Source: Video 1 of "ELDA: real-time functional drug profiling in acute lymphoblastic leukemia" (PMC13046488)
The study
The authors set up a drug-testing assay for human pediatric acute lymphoblastic leukemia (ALL) cells, expanded in mice as xenografts. ALL cells (about 4,000 per well) are mixed with a few human TERT-immortalized mesenchymal stromal cells (about 100 per well) in a type 1 collagen matrix in 384-well plates. Software scores viability from small membrane movements, without dyes.

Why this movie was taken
It is an example of the assay's time-lapse recording and live-cell marking. Grey is the bright-field/phase-contrast image (5x objective). Red is a software overlay, not a fluorescent stain: it marks places where pixels change across a six-image (3 h) sequence, read as membrane movement of live ALL cells. Moving stromal cells can also displace nearby ALL cells, alive or dead. Single panel, one well. The assay takes an image every 30 min for up to 96 h; no clock or scale bar is printed. The patient sample and any drug are not stated.

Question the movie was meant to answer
How does the viability of the ALL cells, as marked by the software, behave over the recording?

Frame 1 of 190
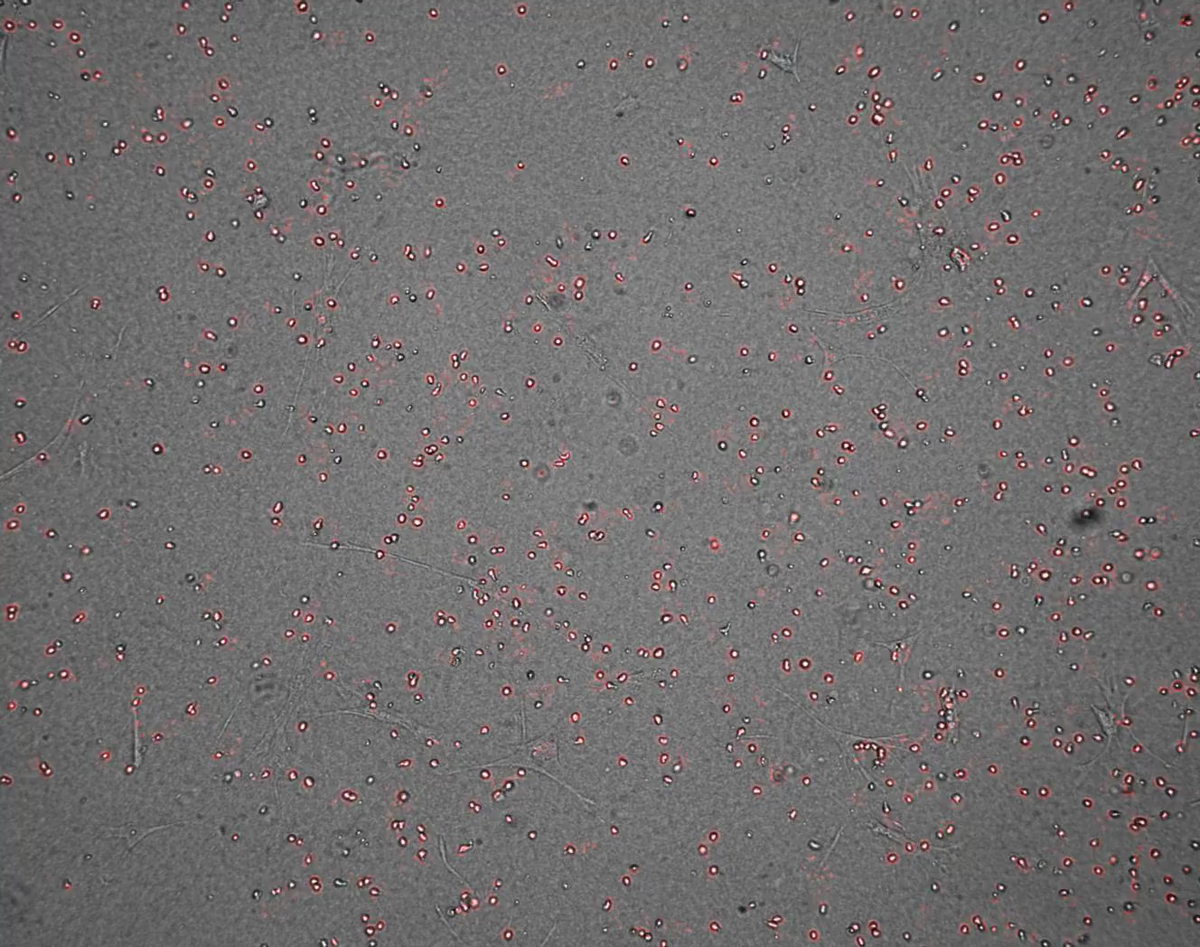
Most of the leukemia cells in this co-culture start out alive and active. Several hundred small, round, refractile ALL lymphoblasts lie singly, in pairs or in small groups within the collagen, and most carry the software's movement mark at their rims. A living blast keeps remodelling its cortical actin, so its membrane ruffles and blebs even when the cell stays put. That takes ATP, and a dead cell loses it, which is why movement can stand in for viability without a dye.

A minority of round bodies are unmarked. They are probably dead or dying cells left from thawing or embedding, though a quiet or out-of-focus live cell could look the same. Faint marks in the gel beside some blasts probably record cells that shifted within the 3 h window.

The few long, spindle-shaped cells are the mesenchymal stromal cells, already spread with thin processes gripping the matrix. Some blasts line up or cluster along them. In marrow, such stroma supports ALL cells through CXCL12, adhesion and survival signals, and primary blasts usually die quickly without it; contact here may be attraction or chance.

The recording tests whether this active fraction persists, grows or collapses. Pairs could be daughters or neighbours; one frame cannot tell.

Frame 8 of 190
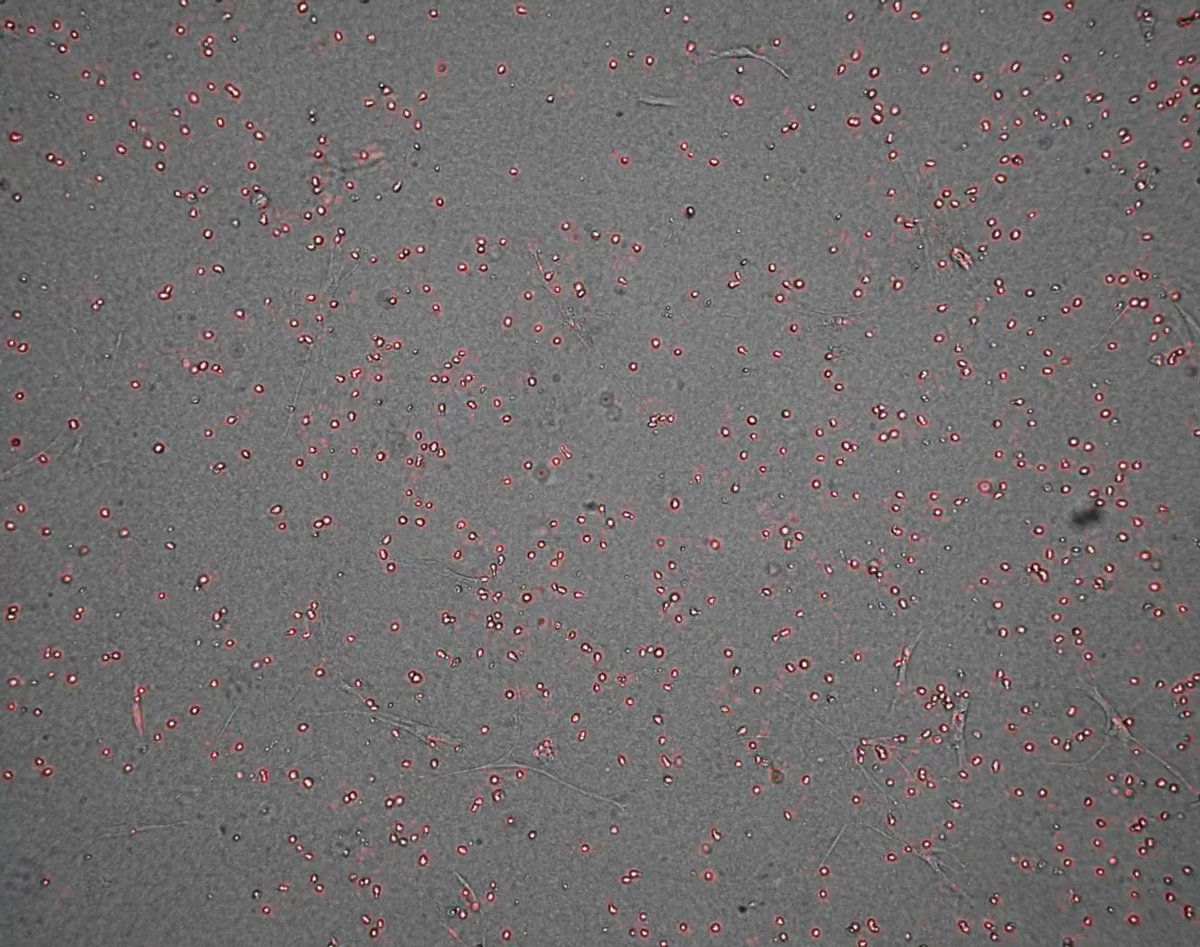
The leukemia cells hold their viability through this first stretch, about 3.5 h if frames are 30 min apart. Most blasts still carry the movement mark, and unmarked bodies have not visibly increased, so no wave of early death follows embedding. Many blasts have also shifted and regrouped with their neighbours, though slow creep of the gel could add to this.

The stromal cells change more. Near the cluster of blasts, one broad, branched stromal cell draws out into a spindle with a long process. Another, farther off, lengthens and shifts position. They are probably polarizing, pulling on collagen through integrins and actomyosin as they migrate.

Blasts that lay in a row along one stromal cell gather toward one end of it as that cell becomes a clear spindle. They may be crawling on it or being carried by it. Passive carrying would move dead cells too, so marks here are weaker evidence of life than marks on isolated blasts.

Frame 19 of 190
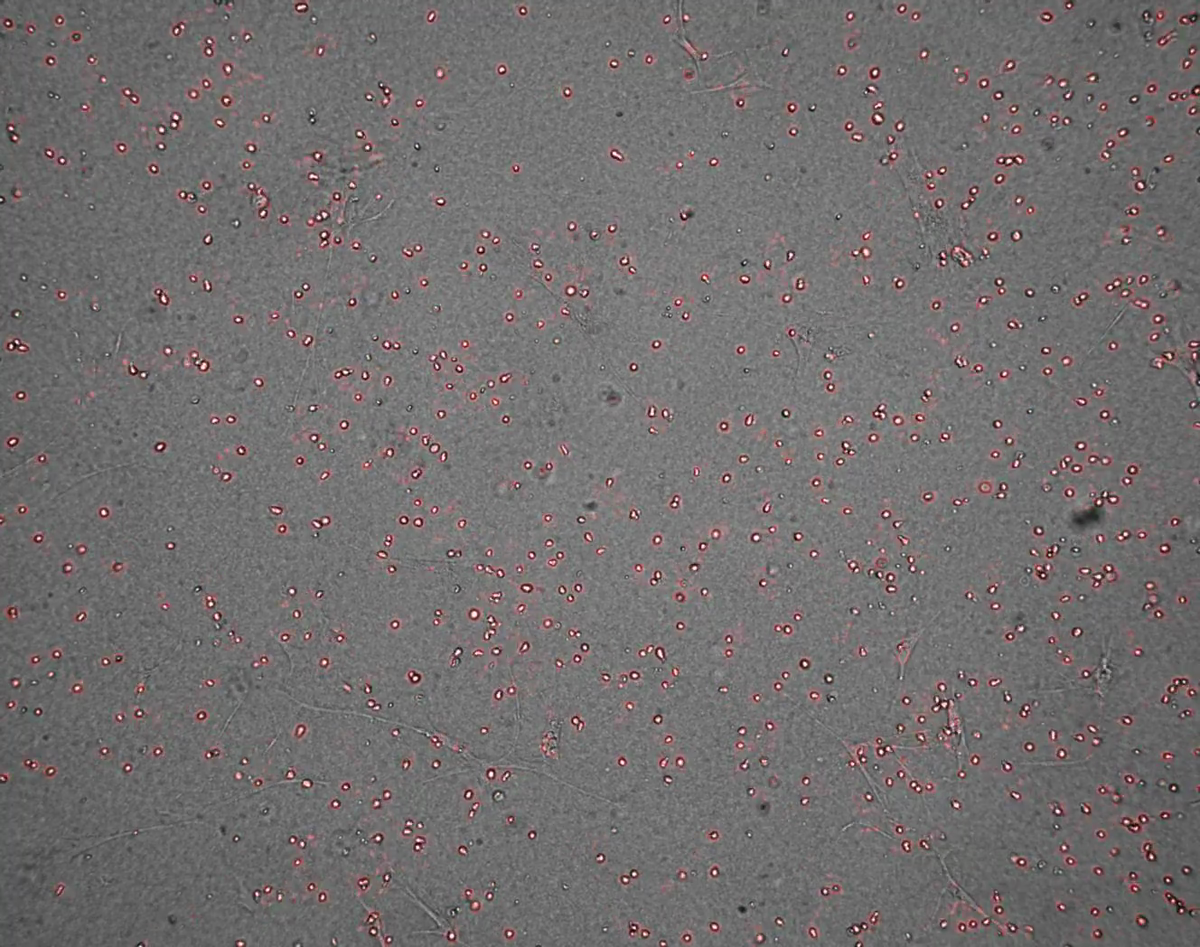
The leukemia cells stay active through about 5.5 h more: most blasts still carry the movement mark while changing neighbours and spacing, and unmarked bodies show no clear rise. Marked pairs come and go, but none can be followed through a division, so proliferation remains unproven.

The stromal cells are migrating and reshaping. Near the upper edge, two of them pass one another in opposite directions, and one turns and trails a long process. On the right flank, a long branched cell first bows, then contracts within about an hour into a compact, rough body with thin strands left behind. Probably its adhesions let go and actomyosin pulled in the cell body; rounding for mitosis or early injury could look similar.

Blasts stay grouped around the central spindle cell, now lying along its side. That persistence favours adhesion over chance, although a pulling stromal cell could also drag the collagen and its blasts together.

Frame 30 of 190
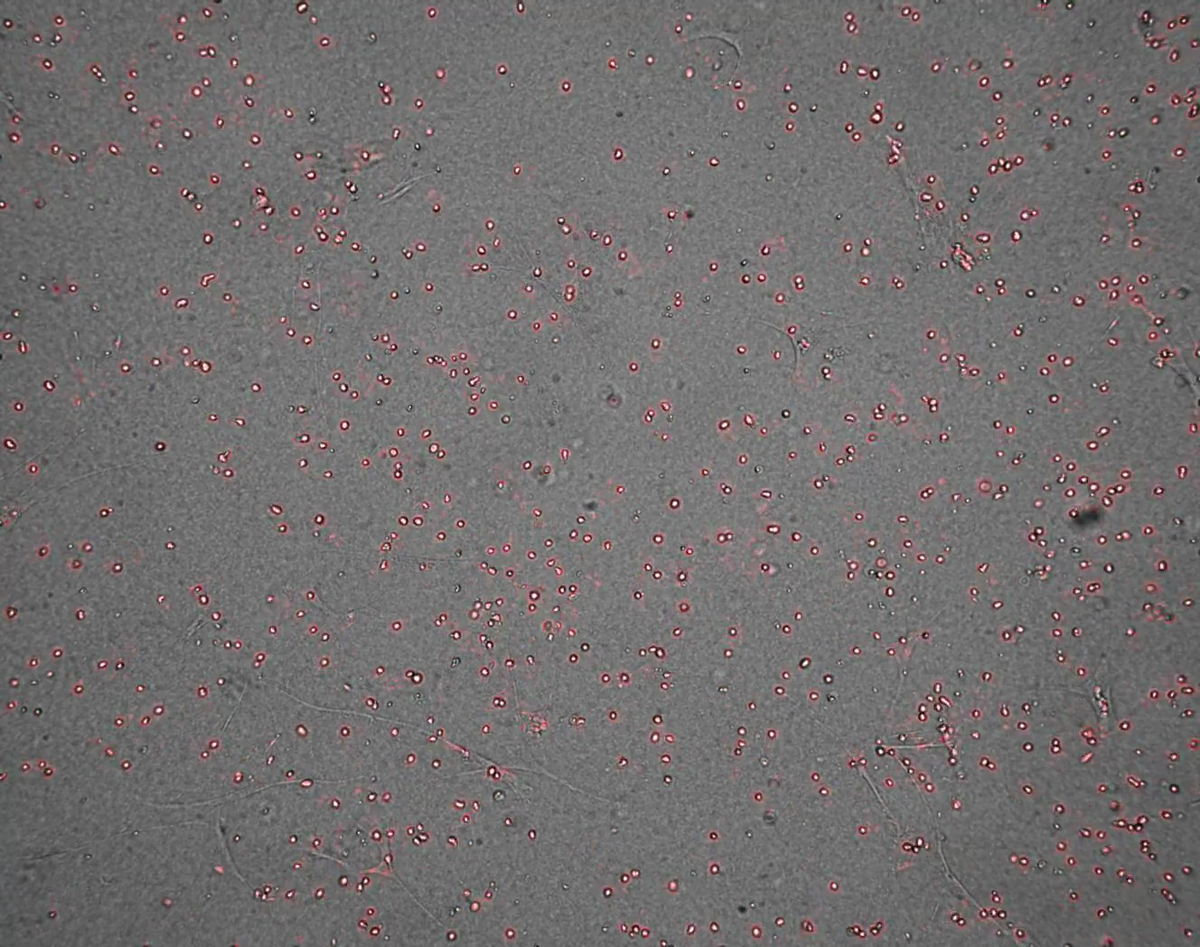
The leukemia cells are still viable after another 5.5 h or so. Most blasts carry the movement mark and keep changing neighbours, while the unmarked bodies show no clear increase. Small, frequent rearrangements with no loss of activity suggest that the cortical actin machinery is still powered; cell number gives no clear sign of growth.

The stromal cells supply the larger changes. The one that had contracted on the right flank puts out thin processes again, including a long sideways one, then draws into a narrow spindle. Its recovery, still as one cell, argues against my earlier alternatives of injury or mitosis and fits a cycle of adhesion release and re-spreading. Near the upper edge, one stromal cell curls into an arc, and another at the upper left changes from a branched form to a smooth spindle, probably as it repolarizes along new collagen contacts.

Blasts remain beside the stromal cell in the lower-right cluster, where a straight process now stands out with blasts at its ends. This supports lasting association, but not yet a survival benefit, since isolated blasts stay active too.

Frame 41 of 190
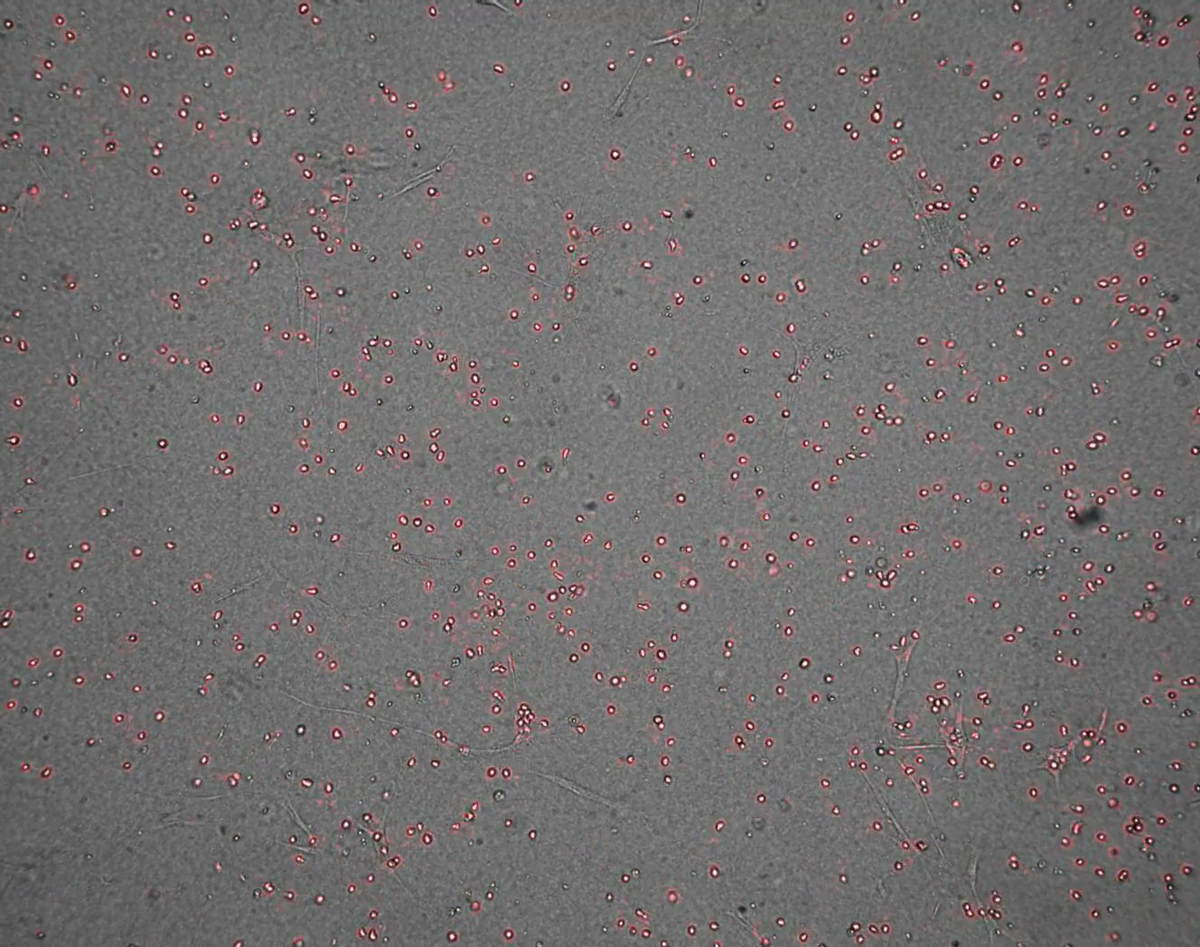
The leukemia cells remain viable about 20 h into the recording (at 30 min per frame). Most blasts still carry the movement mark, including isolated ones that no stromal cell is visibly moving. Any small fall in the marked fraction is too slight to judge by eye, and I see no clear growth.

The right-flank stromal cell repeats its cycle. It broadens, narrows to a spindle, draws into a compact, rough body, then within about an hour spreads into a branched form with a long oblique process. This second recovery strengthens the case for adhesion release and re-spreading over injury. Near the upper edge, the arched cell straightens into a branched one.

Below the centre, a stromal body appears to slide along its long process and become a separate spindle, while blasts pack tightly at the end of a neighbouring curved process. Adhesion to stroma probably holds them there, perhaps with chemokine attraction, but traction on the collagen could also have swept them together.

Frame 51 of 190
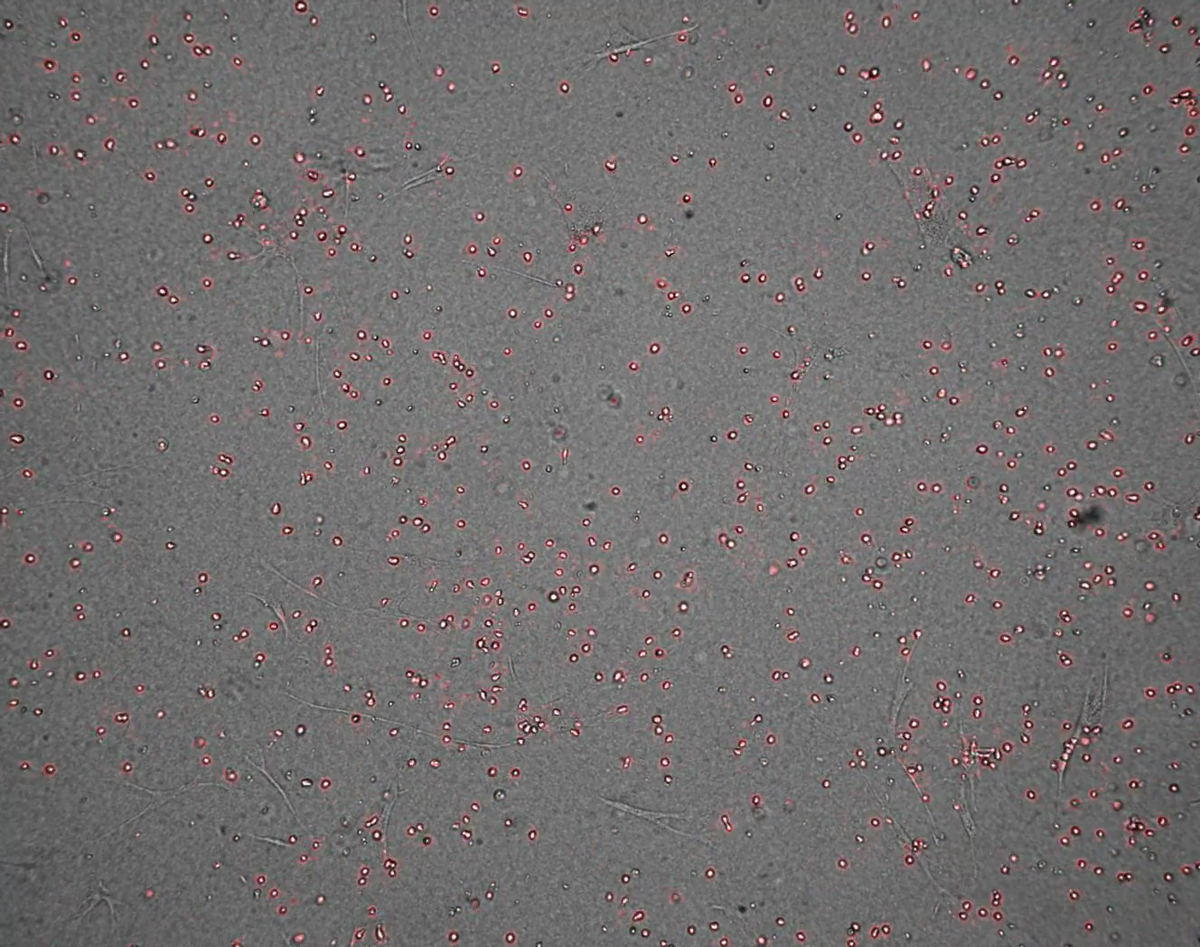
The leukemia cells keep their viability through another 5 h or so, to about 25 h at 30 min per frame. Most blasts, including isolated ones, still carry the movement mark while regrouping, with no clear rise in unmarked bodies and no traceable division.

Contacts with stroma prove reversible. The blasts packed at the end of the curved process below the centre loosen and partly disperse although the process remains, so that cluster was not firmly adherent. On the right flank, the branched stromal cell stretches into a long spindle with marked blasts along its body; some of their movement may be passive.

Other stromal cells also reshape: the one near the upper edge straightens early and stays extended, and the spindle below the centre moves farther from its former process and forks. Above the centre, a rough, granular body develops among the blasts beside a straight process. It may be another stromal cell retracting, but local cell death is possible; re-spreading would favour the former.

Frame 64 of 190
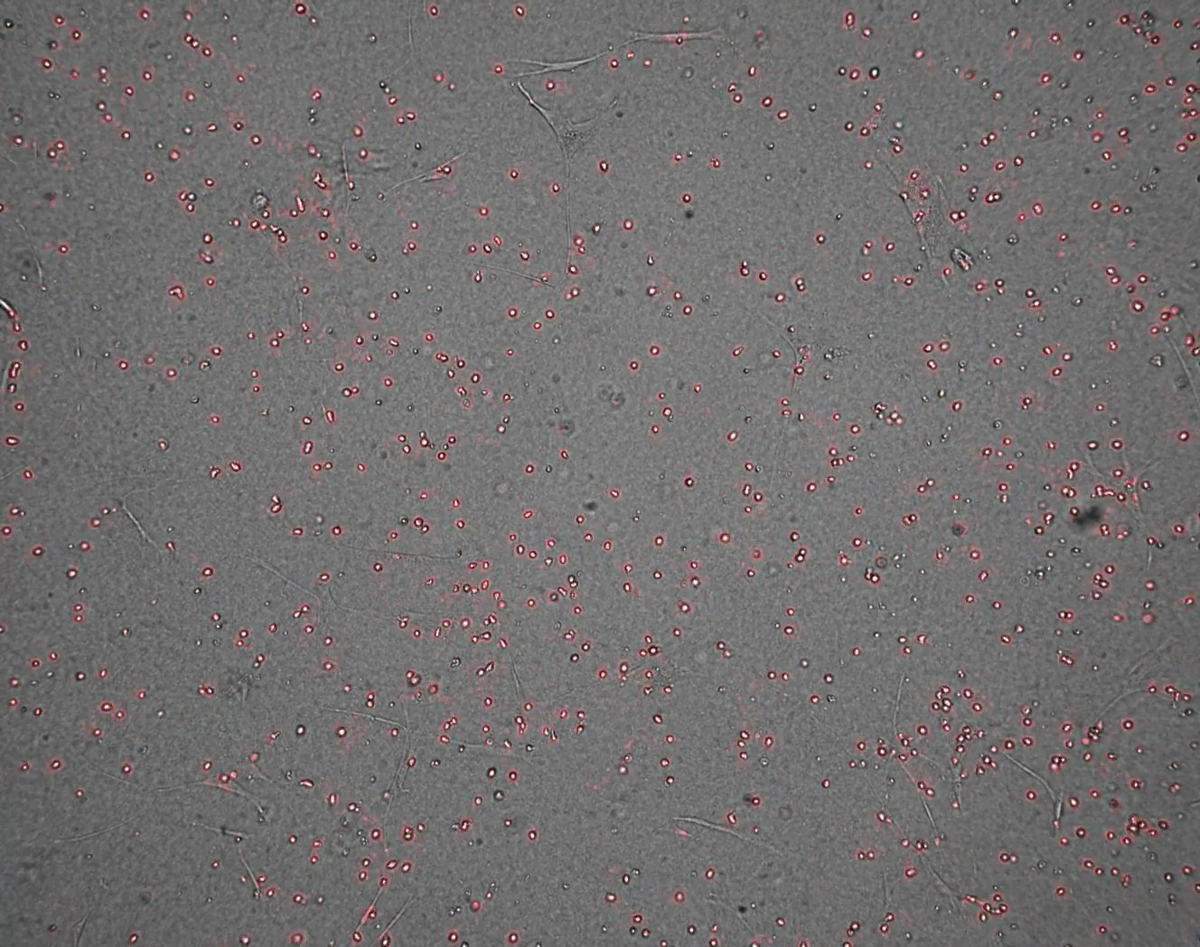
Most leukemia cells remain viable to about 32 h (at 30 min per frame), including blasts away from visible stroma, but the population is starting to thin. About 80% of round bodies carry the movement mark, against about 85% over the first 20 h, and unmarked bodies have become somewhat more common.

Within the lower-right cluster, a stromal cell almost certainly divides. It draws in its processes and rounds into a smooth body larger than any blast at about 28 h, pinches into two about an hour later, and flattens again by 30 h. Neighbouring blasts tighten as it rounds and loosen as it re-spreads, so its change of shape probably moves them. They keep their marks after dispersing, so their activity does not depend on staying packed against stroma.

Above the centre, the rough, granular body gives way to a broad stromal cell farther up, trailing a long process back to that site; this favours retraction, re-spreading and migration over local death. On the right flank, the long spindle resolves into two stromal parts: one withdraws up and away, while the other stays bent with a new process toward the cluster. No smooth rounding is visible there, so two cells side by side probably parted.

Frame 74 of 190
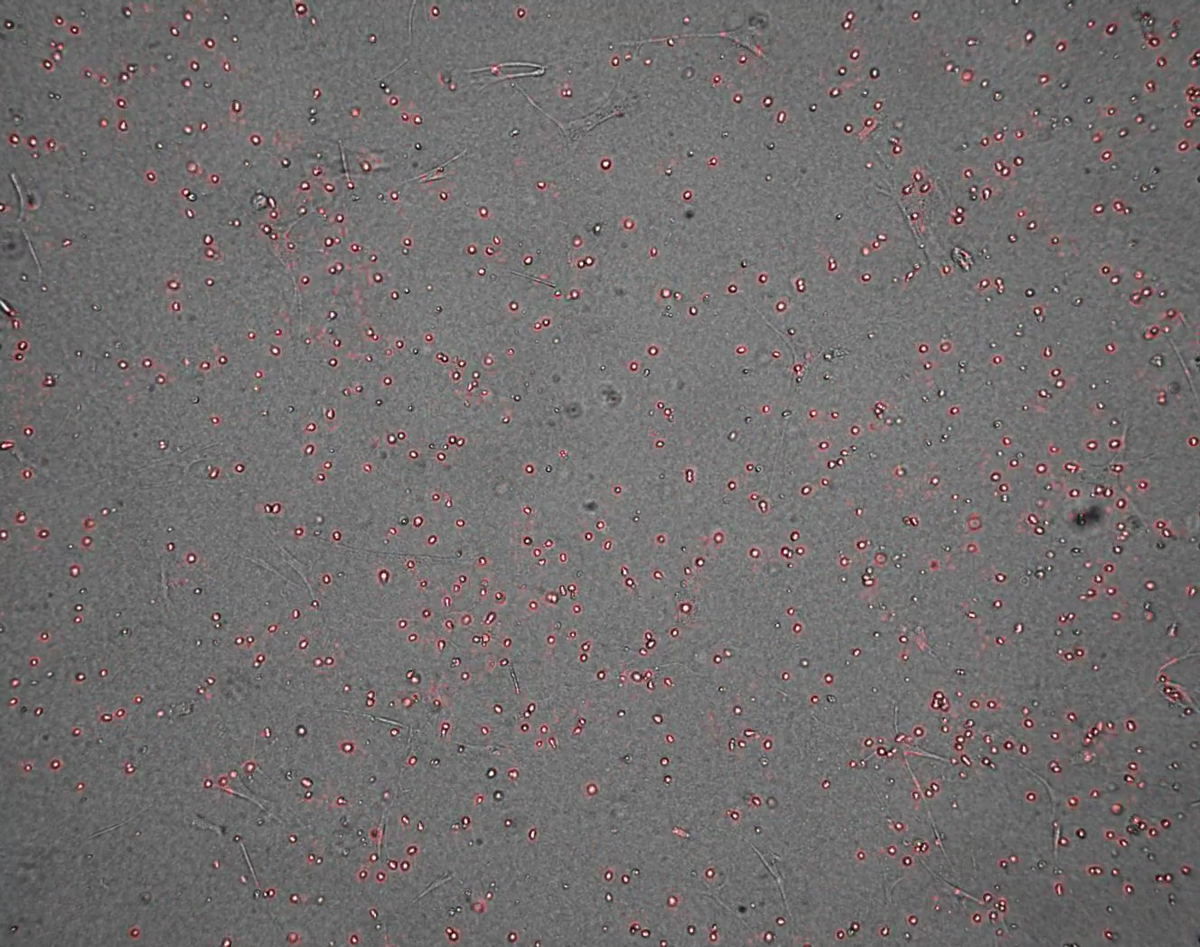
Most leukemia cells keep their viability to about 37 h at 30 min per frame, but the loss that had begun is now plain. About 76% of round bodies carry the movement mark, against about 85% over the first 20 h, and unmarked bodies have risen by roughly half. They appear among active neighbours, so blasts are falling quiet singly rather than in a wave. I see no traceable blast division.

The stromal cells keep migrating. Near the upper edge, the broad cell loses the long process it had trailed, which fits rear detachment after its move. One neighbour shortens and thickens while another forks at its leading end. Below the centre, the spindle disappears from its earlier place and a steeper one lies farther down, probably the same cell having turned.

Beside the lower-right cluster, a stromal cell withdraws toward the right edge and curves around a few blasts, while a forked one among the blasts shows the mark along its own processes. The mark therefore also picks up stromal movement, so marks touching stroma say less about blast viability than those on isolated blasts. The cluster rearranges but persists, as expected for loose, reversible contact.

